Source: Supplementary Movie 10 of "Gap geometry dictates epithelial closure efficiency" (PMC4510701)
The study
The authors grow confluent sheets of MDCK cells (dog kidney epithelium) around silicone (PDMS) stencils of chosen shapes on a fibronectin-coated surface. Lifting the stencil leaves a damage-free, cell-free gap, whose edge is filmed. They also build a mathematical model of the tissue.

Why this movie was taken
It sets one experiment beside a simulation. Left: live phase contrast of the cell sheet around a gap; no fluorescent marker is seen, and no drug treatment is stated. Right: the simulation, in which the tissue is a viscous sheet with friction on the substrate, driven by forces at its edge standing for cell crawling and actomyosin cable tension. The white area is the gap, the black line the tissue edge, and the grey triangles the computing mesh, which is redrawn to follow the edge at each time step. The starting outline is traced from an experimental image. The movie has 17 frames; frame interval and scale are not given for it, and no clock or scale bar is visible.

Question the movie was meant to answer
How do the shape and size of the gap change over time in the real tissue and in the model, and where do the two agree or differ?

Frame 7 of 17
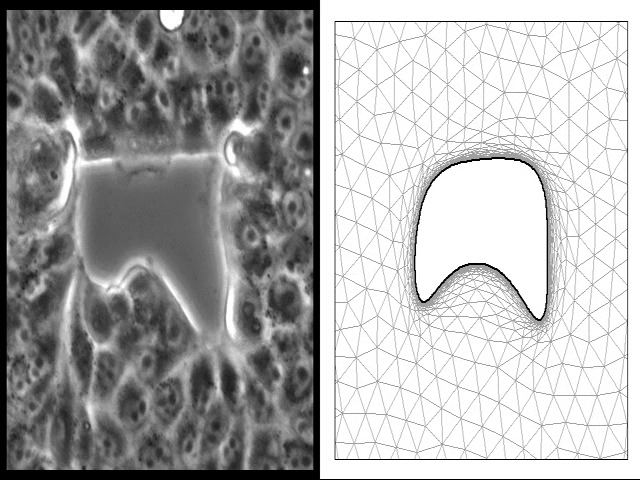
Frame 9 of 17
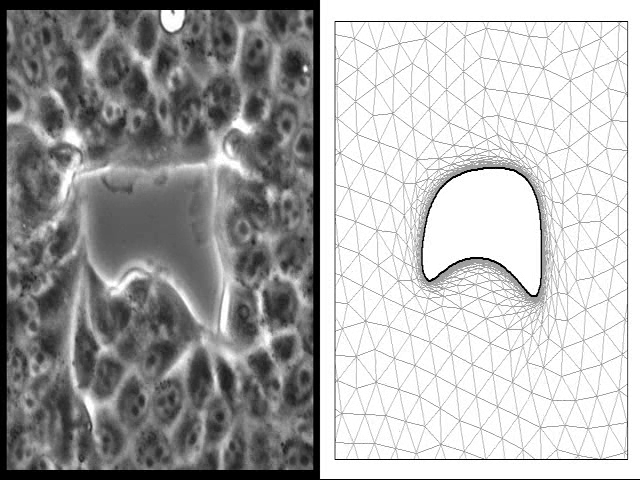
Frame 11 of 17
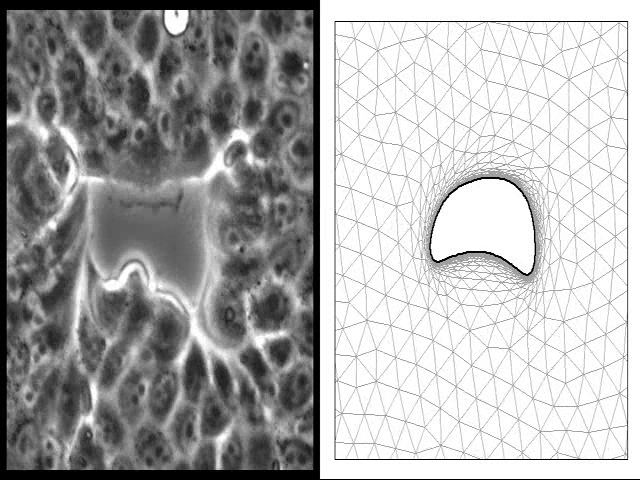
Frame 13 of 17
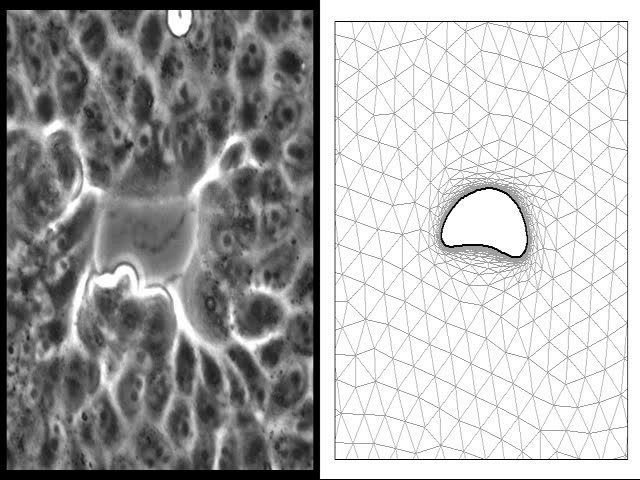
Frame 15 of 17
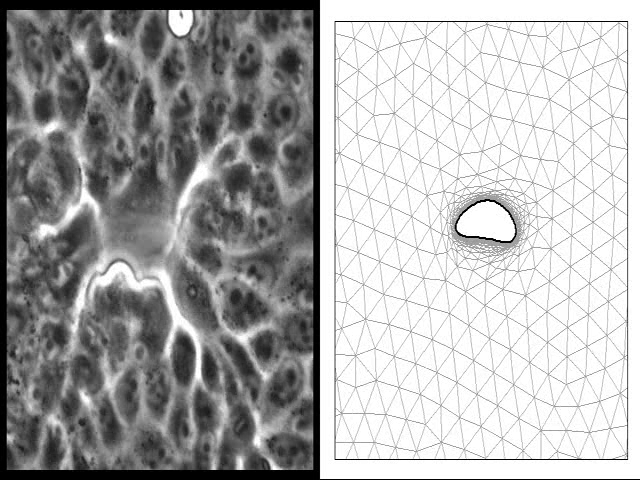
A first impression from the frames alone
The two flanks of the closing wedge take opposite shapes around the time they meet. Through frames 7-10 both flanks have bright, steep margins. Around contact (frames 10-12) the outer-flank cell loses its halo and spreads into a thin, broad margin. The tongue flank it meets keeps and broadens its halo, gathers into a compact shape and shifts away. A symmetric zipping seam would be expected to flatten on both sides. Contact may trigger a one-sided switch: one cell sheds its contractile edge and crawls while the other contracts or is repelled. This resembles contact inhibition or a repulsive boundary, but that is inference from a single seam. Passive squeezing of the tongue is the main alternative.

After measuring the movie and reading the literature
One wall flattens, the other rounds up
In one closing corner of one gap in a cell sheet (with similar timing in 1 of 8 other corners compared), a tall cell on the outer wall abruptly flattened as the corner zipped up to it, while the tissue tongue opposite stayed tall, rounded up and shifted back; whether contact, pushing or chance caused this is untested.

Limits first. The tests that would name a cause (myosin or Rac/Rho reporters, a junction marker, cell height, faster frames) cannot be run here. What follows is one cell in one corner, with similar timing in 1 of 8 corners compared in other gaps.

What is seen. Two edges close like a zip: the flank of a tissue tongue and a bulging outer-wall cell. Both are steep and bright to frame 10. Between frames 10 and 11 the outer cell's bright band collapses (207 to 31 pixels) and becomes a broad pale margin. Its nucleus then moves 7-10 pixels per frame, against 2-7 before. The tongue thickens its halo and rounds up; its flank, moving toward the seam until frames 9-10, is 27 pixels back by frame 17. Brightness is steady. The observation holds.

What it means. Mutual repulsion fits poorly: the outer cell advances, the seam stays joined, and tissue at the tongue base moves left as well. The likeliest reading, at about even odds, is that the outer cell spreads and crawls while the convex tongue, held back by the edge cable, is crowded and piles up. Pushing is inferred, not measured.

What went against me. The abrupt change coincides with the seam, so contact as trigger survives. The outer cell's speed-up is modest. By eye over half of its lost edge was still free, but the automatic mask leaves only about a fifth. The tongue's left side begins brightening at frame 9, but within its earlier range. In this gap's own left corner the tongue flank lost its bright band as the corner closed.

Repeats. The 5 ug/ml fibronectin left corner matches in timing, though there the tongue continues toward the outer wall for 2-3 frames before turning back. Its right corner has an outer wall already pale before the flanks meet. Both 20 ug/ml corners lack a steep outer band; in both at 40 ug/ml the tongue spreads; neither Arp2/3-inhibited corner switches. The effect is therefore not general.

The paper and others. The source describes protruding tissue held back by the cable until neighbours catch up; Fig. 6b shows this gap without comment on the seam. Nearest opened paper: colliding identical MDCK sheets displace each other (PMC9276766), though there the denser one wins. Left as new is only the abrupt flattening of one cell at a closing corner: a small new case of a known kind.

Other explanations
(a) Contact makes the outer cell flatten (a new junction releases its edge cable), the tongue changing passively. For: timing within one frame in 2 of 9 corners compared (main right; 5 ug/ml left). Against: 5 ug/ml right flattened first; the others show no switch. How much edge was free is unresolved. 0.25.
(b) Contact repulsion or contact inhibition, Eph-like. For: the tongue flank reverses at contact in the main movie. Against: the outer cell advances instead of retreating, the seam stays joined, the tongue's shift extends to its base, in 5 ug/ml left the tongue does not retreat at once. 0.05.
(c) Chance: a rounded or poorly attached cell respreads as the seam arrives. For: bulging from frame 1, its bright band already shrinking since frame 4, one cell only, and most corners lack it. Against: similar timing in one other corner. 0.18.
(d) Focus or exposure artefact: brightness stable, neighbouring edges do not jump. 0.02.

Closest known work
Nearest opened: PMC9276766 (passages): when identical MDCK sheets collide, the boundary moves, denser or wider tissue displacing the other. Same: one front displaces another of the same cell type, no different identities needed. Differs: millimetre sheets over many hours; here a single flattened cell faces a crowded-looking tongue that moves back, the opposite direction to density (density not measured). What is left as new is only the abrupt one-cell flattening at the closing corner.
PMC4510701 (source, read in part): crawling-versus-cable tug-of-war that holds the tongue back; the seam is not described.
PMC12527913 (passages): convex edges crawl, concave edges purse-string; no corner contact.
PMC5550979, PMC6589087 (abstracts from search only, not opened): Eph-type repulsion strong between unlike cells, weak between like cells in the former; leads, not tests.

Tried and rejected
Block image correlation of the tongue was too noisy (jumps of 5-12 px) and was replaced by nucleus and edge tracking. Sheet-wide late flattening: the top edge dims from 219 to about 174-187 (frames 5-10) and 163-172 (frames 11-13), with no abrupt jump; mild dimming occurs without contact, but this does not explain the switch. The claim that the tongue brightens first on the side away from the seam was weakened: its frame-9 value is within its earlier range. The claim that the outer cell flattens along a largely free edge was weakened: eye and mask disagree. The left tongue flank's loss of its bright band was not used as a contact-free control because that corner was closing.

